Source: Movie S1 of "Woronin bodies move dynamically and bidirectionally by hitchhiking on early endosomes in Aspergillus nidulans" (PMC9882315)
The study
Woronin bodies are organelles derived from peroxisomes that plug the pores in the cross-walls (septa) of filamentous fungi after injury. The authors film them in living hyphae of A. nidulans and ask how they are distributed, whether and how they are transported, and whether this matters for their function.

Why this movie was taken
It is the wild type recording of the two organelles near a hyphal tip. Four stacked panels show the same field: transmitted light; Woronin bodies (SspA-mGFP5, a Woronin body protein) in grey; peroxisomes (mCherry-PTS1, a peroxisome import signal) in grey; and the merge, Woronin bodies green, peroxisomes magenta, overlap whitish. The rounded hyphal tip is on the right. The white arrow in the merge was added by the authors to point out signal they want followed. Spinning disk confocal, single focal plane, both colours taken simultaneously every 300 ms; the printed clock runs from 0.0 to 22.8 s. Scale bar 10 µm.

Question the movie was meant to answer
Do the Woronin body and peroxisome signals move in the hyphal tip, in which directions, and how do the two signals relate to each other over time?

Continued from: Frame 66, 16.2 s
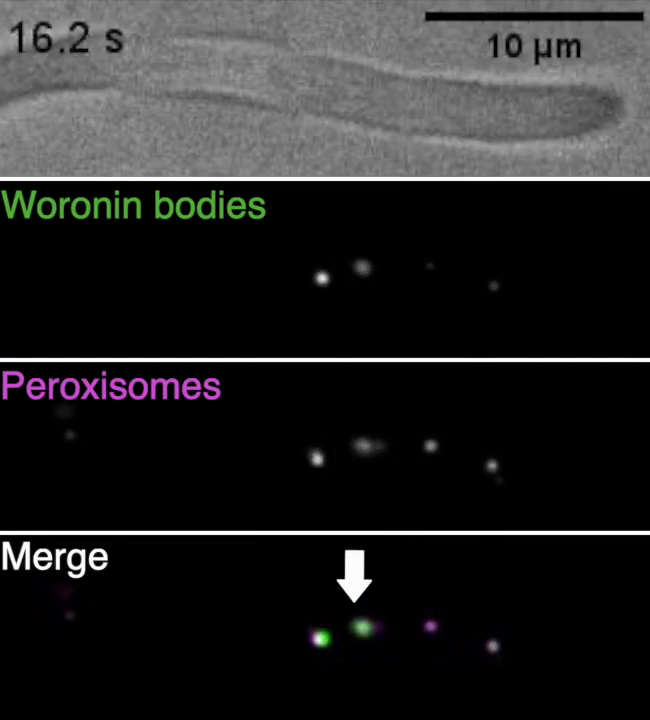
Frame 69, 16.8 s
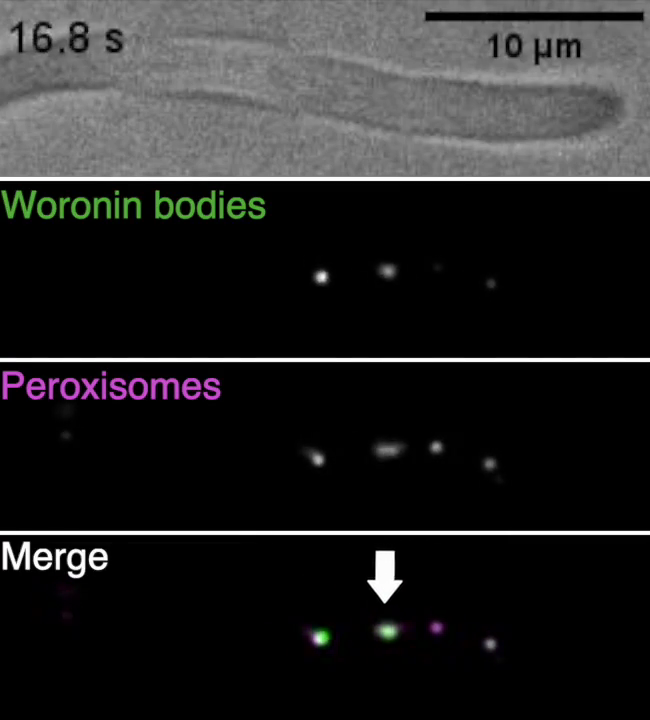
The Woronin body keeps running toward the tip and speeds up. Its SspA core advances about 1.2 µm in 0.6 s, averaging just under 2 µm/s and ending about 11 µm behind the apex. This is the fastest average tipward speed noted so far, close to that of the earlier rearward run. Rapid transport in both directions fits kinesin and dynein acting alternately on the same cargo or carrier. The second step is only about half as long as the first, so the run remains uneven.

The peroxisome goes with the core. The two PTS1 lobes become a more continuous strand along the hypha, still reaching tipward of SspA and so still leading.

The pair behind keeps its bright SspA core in place, but its peroxisome extends a dim tail about 0.5 µm away from the tip. That tail points opposite to the departing body, so it probably reflects separate pulling or reshaping. The peroxisome ahead drifts about 0.25 µm tipward before any visible contact, while the small double-labelled body slips slightly rearward, again against bulk flow.

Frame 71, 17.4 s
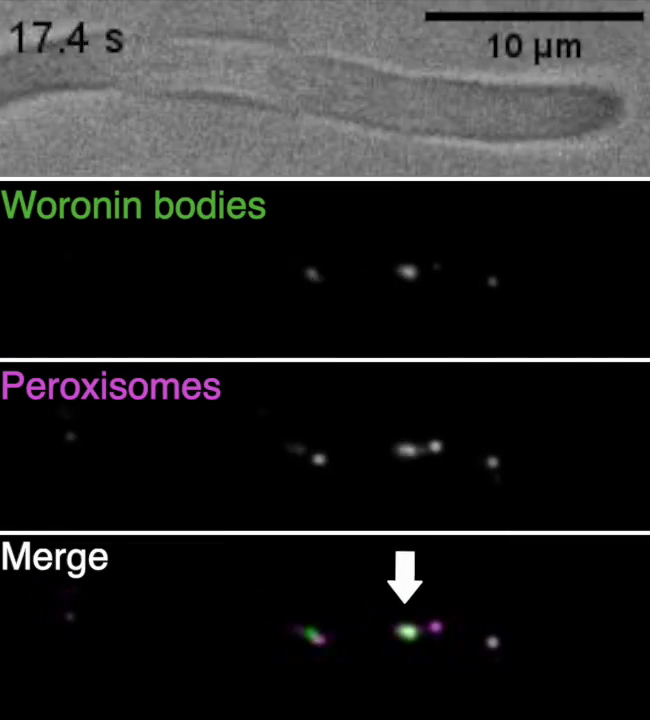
The Woronin body keeps travelling toward the tip, while the Woronin body it left in the middle pair begins to move the opposite way. The arrowed SspA core advances about 0.9 µm in two equal steps, roughly 1.6 µm/s, ending about 10 µm behind the apex. Its leading PTS1 extension now reaches the peroxisome ahead through a dim bridge. That peroxisome stays put, so the peroxisomes touch before the core arrives, as at earlier encounters, and this is not yet capture.

In the middle pair, the dim PTS1 tail stretches rearward and separates from the bright peroxisome, which hardly moves. The SspA core follows about 0.4 µm, mostly in the last step, so it now lies between the two, elongated and dimmer. Peroxisome signal leading and core following suggests dynein pulling on the peroxisome or a carrier here too, supporting the earlier reading of the tail as separate pulling. Some SspA remains at the bright peroxisome. Simultaneous opposite movements again exclude bulk flow.

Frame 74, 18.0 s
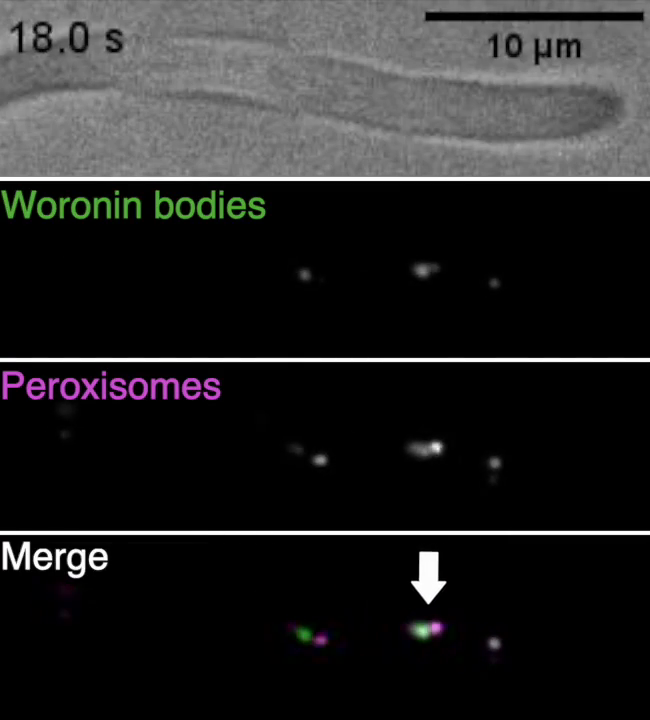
The Woronin body slows as it closes on the peroxisome ahead. Its SspA core advances about 0.6 µm in 0.6 s, roughly 1 µm/s against 1.6 before, ending a little over 9 µm behind the apex. The PTS1 bridge shortens and fills until the two peroxisome signals abut, and the core's SspA now touches the faint SspA there. That peroxisome stays put while its PTS1 signal brightens, probably because the arriving peroxisome overlaps it; matrix transfer is not shown. Slowing on contact suggests drag or crowding, but weakening kinesin traction would look the same.

In the middle pair, the SspA core shifts another 0.4 µm rearward by 17.7 s, then stops. It rounds up beside the dim PTS1 lobe, leaving little SspA on its former bright peroxisome. The lobe barely moves, so the core has caught up with peroxisome material that went first. The core, about 0.4 µm from the lobe's centre, overlaps little PTS1 signal, which could reflect a partly budded core or one displacing the peroxisome matrix.

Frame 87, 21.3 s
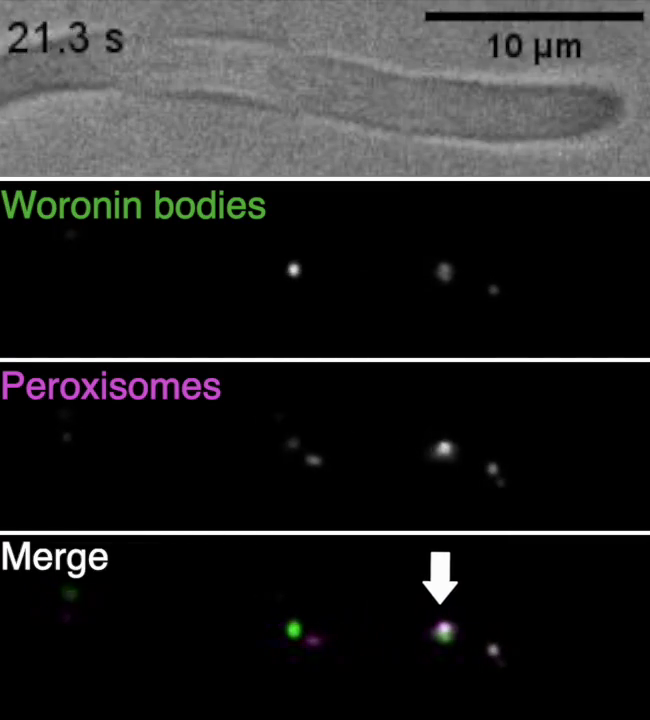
The Woronin body reaches the peroxisome ahead and, this time, stops beside it. Its SspA core advances about 0.7 µm by 18.6 s, then only creeps, ending about 8 µm behind the apex. From 18.6 s its SspA resolves into two similar lobes, 0.3–0.4 µm apart: one over the bright left-behind peroxisome, the other over dim PTS1 signal that has passed to its tipward side. SspA at that bright peroxisome is now about four times its earlier faint level, and the PTS1 spot stays about half again brighter, while the total signal of the two does not rise. Two overlapping organelles would look like this, and so would fusion or transfer of contents. The cluster shifts about 0.3 µm tipward together. Its stay outlasts the earlier crossings and fits docking or tethering, though balanced kinesin and dynein could also hold it.

The middle SspA core pauses, then moves about 0.6 µm rearward with the dim PTS1 lobe. Its marked brightening is probably a return to focus, since new SspA import would be slow. Only about 0.3 µm, near the diffraction limit, separates core and lobe, so it may be enclosed at one side, partly budded or attached. The small double-labelled body shifts about 0.3 µm, mainly across the hypha. The farthest SspA body appears, then fades, probably through focus.

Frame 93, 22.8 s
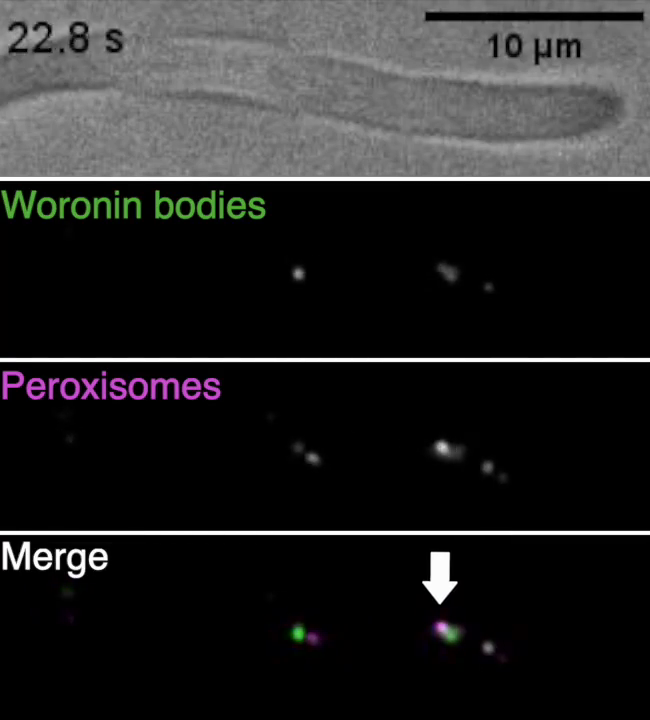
The Woronin body is still beside the peroxisome it reached, but the cluster now stretches along the hypha. The tipward SspA lobe moves about 0.3 µm farther tipward, while slightly fainter SspA stays with the bright peroxisome, which slips slightly rearward. Dim PTS1 signal accompanies the tipward lobe. This fits a loosely tethered cluster rearranging, perhaps with kinesin pulling one end; a single joined peroxisome being stretched, or rotation, is equally possible. The movie ends before any departure, so lasting capture and fusion both remain open.

In the middle pair, SspA core and dim PTS1 lobe shift together about 0.3 µm, back toward the bright peroxisome. That shared movement strengthens the case that the core remains attached to peroxisome material despite their offset. The core's dimming is probably defocus.

The small double-labelled body slips about 0.25 µm rearward with both markers, opposite to its SspA-poor companion, so movement remains individual to each organelle.

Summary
In this hyphal tip, which looks intact in a single still transmitted image, a Woronin body travels both ways together with peroxisome material. From 0 to 3.9 s its SspA core moved tipward from about 9 µm behind the apex, separating around 1.8 s from a peroxisome that kept faint SspA. It shuttled 5–7 µm behind the apex until about 7.8 s, then turned rearward. This run peaked near 2.4 µm/s around 11 s, passed the left-behind peroxisome and ended about 14 µm back, beside the middle pair, by 13.2 s. From 14.4 s it returned tipward, averaging almost 2 µm/s at its fastest, then settled beside the left-behind peroxisome, about 8 µm back, from 18.6 to 22.8 s. Neighbours moved little, and sometimes the opposite way, which excludes bulk flow. Fast runs, pauses and reversals fit alternating kinesin and dynein on microtubules, with or without an early endosome carrier. None of these is labelled.

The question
The movie answers clearly that both signals move, and in both directions: tipward at 0–3.9 and 14.4–18.6 s, rearward at 7.8–13.2 s. It partly answers how they relate. The arrowed core kept PTS1 signal throughout (9.0, 12.0, 16.8 s), but the offset and shape varied, and the PTS1 signal could separate into pieces (1.8, 10.5 s). Several peroxisomes with little or no detectable SspA stayed nearly still, so labels are not always paired. In the middle pair, the core changed sides of the bright peroxisome (0.0 versus 22.8 s). One long-range traveller in one hypha cannot show how common this is, what drives it, or whether the core is enclosed or attached.

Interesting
1. PTS1 signal often leads the core, both rearward (9.0, 12.0 s) and tipward (16.2, 16.8 s), but not always: near 11.1 s it extended about equally both ways. Force may act on the peroxisome, with the core as cargo. Moderately sure, because PTS1 marks the matrix and membrane is inferred. Test: image a peroxisomal membrane marker with early endosomes, and compare motor mutants and a *pxdA* deletion, which impairs peroxisome hitchhiking. In the study's one *pxdA*Δ recording, the isolated Woronin body has no detectable PTS1 and stays within 2.4 µm, at 0.9 µm/s or less over 0.9 s windows. This agrees with loss of long runs but not of all movement, in one hypha.

2. The peroxisome left behind around 1.8 s keeps bright PTS1 but little SspA, while the core departs. This may be asymmetric division, or two touching organelles parting. From 18.3 s the returning body overlaps it, and SspA there stays about fourfold higher to the end; overlap, fusion or transfer would all fit. Low confidence. Test: membrane marker at higher resolution, dynamin-related mutants, and photoactivated matrix protein.

3. Between 16.8 and 22.8 s the middle core moved from its bright peroxisome to within 0.3 µm of a dim PTS1 lobe, and the two then shifted together. It may be enclosed at one side, partly budded but tethered, or displacing matrix. Fairly sure of the movement, unsure of the cause. Test: correlative electron tomography, and deletion of candidate tethers.

